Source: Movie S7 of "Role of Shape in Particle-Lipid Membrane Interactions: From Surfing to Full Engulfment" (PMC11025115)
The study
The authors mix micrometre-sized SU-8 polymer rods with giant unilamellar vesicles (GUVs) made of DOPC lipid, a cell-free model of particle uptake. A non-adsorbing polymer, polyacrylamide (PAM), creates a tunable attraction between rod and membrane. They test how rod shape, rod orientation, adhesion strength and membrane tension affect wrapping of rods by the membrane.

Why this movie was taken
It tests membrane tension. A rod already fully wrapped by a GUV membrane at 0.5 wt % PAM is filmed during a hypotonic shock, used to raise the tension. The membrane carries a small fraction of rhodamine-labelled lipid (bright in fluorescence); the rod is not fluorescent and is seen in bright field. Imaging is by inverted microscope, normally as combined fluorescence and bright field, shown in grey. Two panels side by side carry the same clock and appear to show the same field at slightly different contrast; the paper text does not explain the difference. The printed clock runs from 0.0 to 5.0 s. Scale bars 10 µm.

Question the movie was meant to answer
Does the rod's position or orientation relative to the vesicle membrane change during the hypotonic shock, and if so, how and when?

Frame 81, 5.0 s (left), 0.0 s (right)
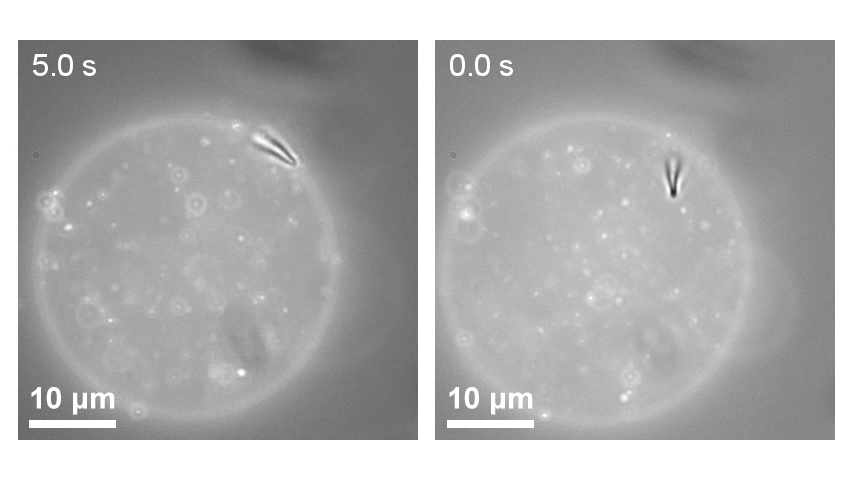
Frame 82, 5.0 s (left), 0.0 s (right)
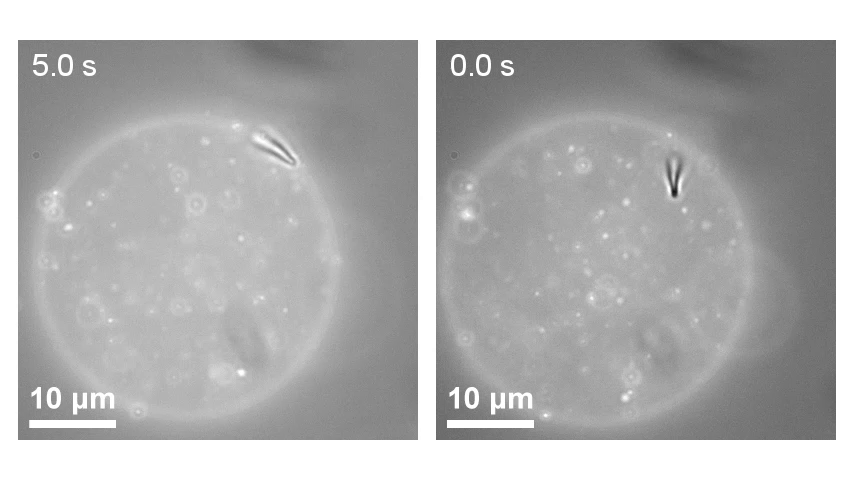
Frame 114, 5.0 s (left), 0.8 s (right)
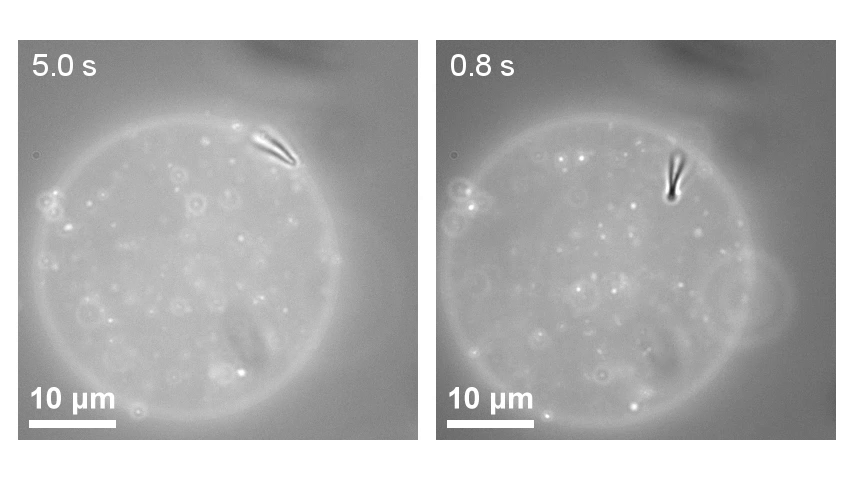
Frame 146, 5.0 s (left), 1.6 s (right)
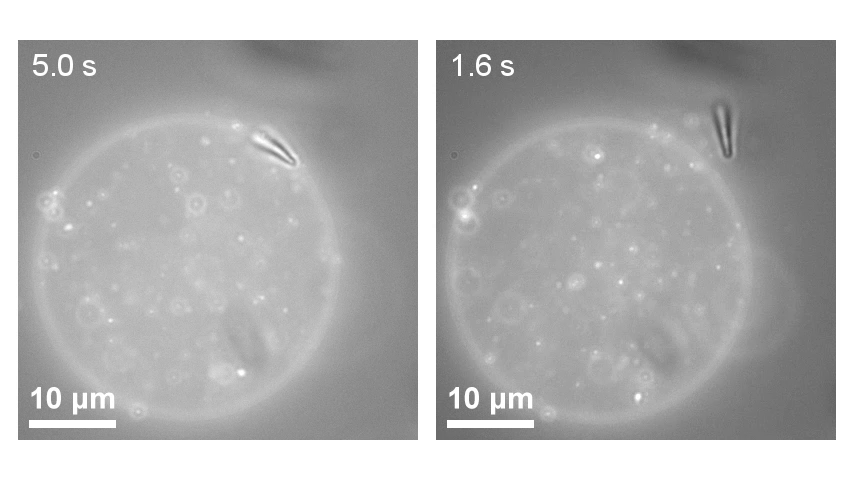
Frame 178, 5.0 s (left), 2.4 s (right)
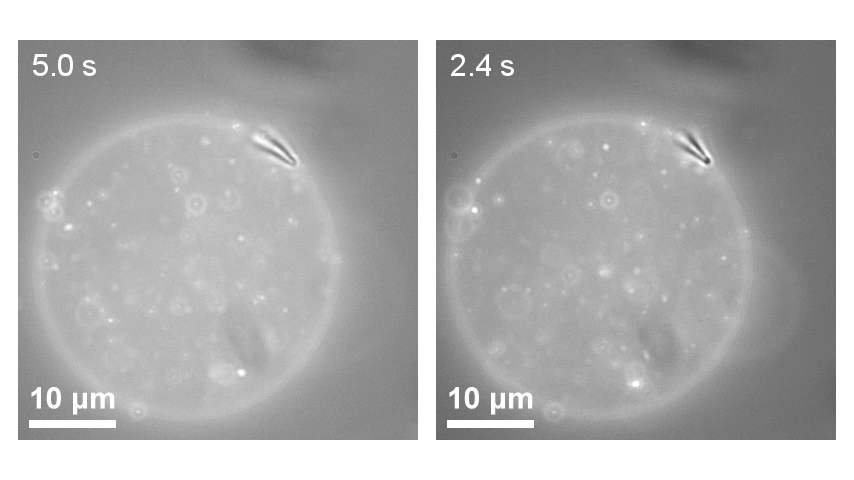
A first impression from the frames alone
The wrapped rod leaves by sudden membrane rupture and expulsion, not by gradual unwrapping. Frames: the rod stays inside the outline through 1.4 s. The outline is open over roughly 5 µm at about 1.5 s, the rod is 7-8 µm away, and by 1.6 s the outline is closed around a GUV about 1 µm narrower. The study's framing (adhesion against bending and tension) predicts peeling or a widening neck as tension rises. Inference: the wrapped state may survive until lysis because the neck or the sleeve's topology is a barrier, so release happens through pore formation.

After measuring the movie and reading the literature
Wrapped rod leaves as its vesicle briefly bursts
In the one event filmed, a membrane-wrapped rod was shot out of a swollen vesicle at the same moment that the vesicle's outline opened beside it, its estimated volume fell by about 7%, and the outline closed again, so the vesicle probably burst briefly rather than only peeling off the rod.

What cannot be tested comes first. One event was filmed, in one vesicle. There is no lumen dye, and the images are too slow to tell whether the membrane tore before or after the rod began to move.

The question is how a wrapped rod gets out when its vesicle is stretched. The paper says it unwraps. The frames show that the vesicle very probably also bursts, briefly, where the rod leaves.

The two panels are one recording, about 20 images per second in the right one. The vesicle radius is flat at 18.15 um for 1.4 s, scatter 0.01 um. Within two or three images it falls to 17.7 um and stays there. For a sphere that is 5% of area and 7.6% of volume. Edge sharpness is unchanged, so focus does not explain it.

In the image at 1.5 s the bright outline is missing over 5.9 um beside the rod; the same measure gives about 2 um or less in the other images tested. Bright material lies outside the break. The rod centre goes from 5 um inside to 3-4 um outside, then is drawn back and ends lying along the membrane.

Objects inside the vesicle move toward the gap in that interval (median 0.46 um; earlier intervals near zero). But patches 8-12 um from the gap did not, and a later interval with vesicle drift shows some motion too. The flow is therefore suggestive only.

The inference is this. A wrapped rod sits in a sleeve open only to the outside. Widening its neck cannot drain the vesicle, and releasing the sleeve adds membrane. Fast volume loss needs a hole. The dilution used, 100 to 83 mM glucose, can take a nearly full vesicle past the roughly 5% stretch that membranes tolerate.

Still open: whether the pore freed the rod or the leaving rod tore the membrane, whether the tear began at the neck, and whether a barrier held the rod wrapped until lysis. A double-exposed image shows the rod already crossing with little gap, which leans weakly toward the rod moving first. Retraction shows that some membrane stayed attached.

The paper reports the ejection and retraction and prints the gap image in Fig. S8 without remark. Osmotic pores are well known; the nearest opened paper has beads leaving laser-heated vesicles through a 67 ms fissure. What is left as new is one osmotic case with a wrapped rod, and a different reading of this movie.

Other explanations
1. Tension-driven unwrapping with continuous membrane only (the authors' reading). For: constant PAM, side-wrapped end state, retraction as if still attached. Against: gives no volume step and no one-image gap. About 10%.
2. Unwrapping first, its fast neck opening or the rod's exit tearing the membrane. For: in the double image the rod is already crossing while the missing ridge is only 7 deg, which if taken at face value puts rod motion before the large gap. Against: that image is double-exposed; its fit and edges cannot order the events. About 25%.
3. Pore caused by lysis tension elsewhere, rod carried out by chance. Against: the gap is where the rod crosses. About 5%.
4. Focus or drift artefact. Against: constant edge width, flat radius for 1.4 s before and 3.4 s after. About 3%.
5. Video blending. Affects frames 140-141 only; the gap image has a single rod and is also in Fig. S8 at 35.15 s. About 2%.
Patch flow alone could also be fluid dragged by the moving rod or whole-vesicle movement.

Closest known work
Nearest: PMC13062984 (opened; 2026): laser-heated GUVs with magnetic beads form a transient fissure (about 67 ms), beads leave, vesicle reseals smaller. Same: opening, time scale, smaller vesicle, particle exit. Different: heating, beads free in the lumen. What is left as new: osmotic stress and a membrane-wrapped rod that ends side-attached, in one event.
PMC4197780 (opened): osmotic swell-burst cycles, single pores several um across, resealing, ~5% strain limit. Same pore physics; no particle.
PMC10859933 (opened): osmotic cycles, invaginations, pore cascades cited; no particle expelled.
PMC9101053 (opened): rupture by forced particle adhesion; no osmotic release.
PMC12636076 (opened): depletion-driven vesicle engulfment; no rupture release in the passages found.
PMC10214445 (title and opening only): dumbbell wrapping.

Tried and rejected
Counting both panels as repeats: same recording. Reading frames 140-141 as the gap: double-exposed. Radius step as defocus: edge width constant. Movie S6 as a strict control: too noisy. Ordering rod motion against tearing: not resolvable at 0.05 s, and the double image leans, weakly, toward the rod moving first. Patch flow as proof of a sink: rejected, because near patches (8-12 um) did not move toward the gap. A fixed-centre edge reading at 70 deg jumped onto another feature and was discarded. The bright blob outside (sleeve, inner vesicle or debris) could not be identified.

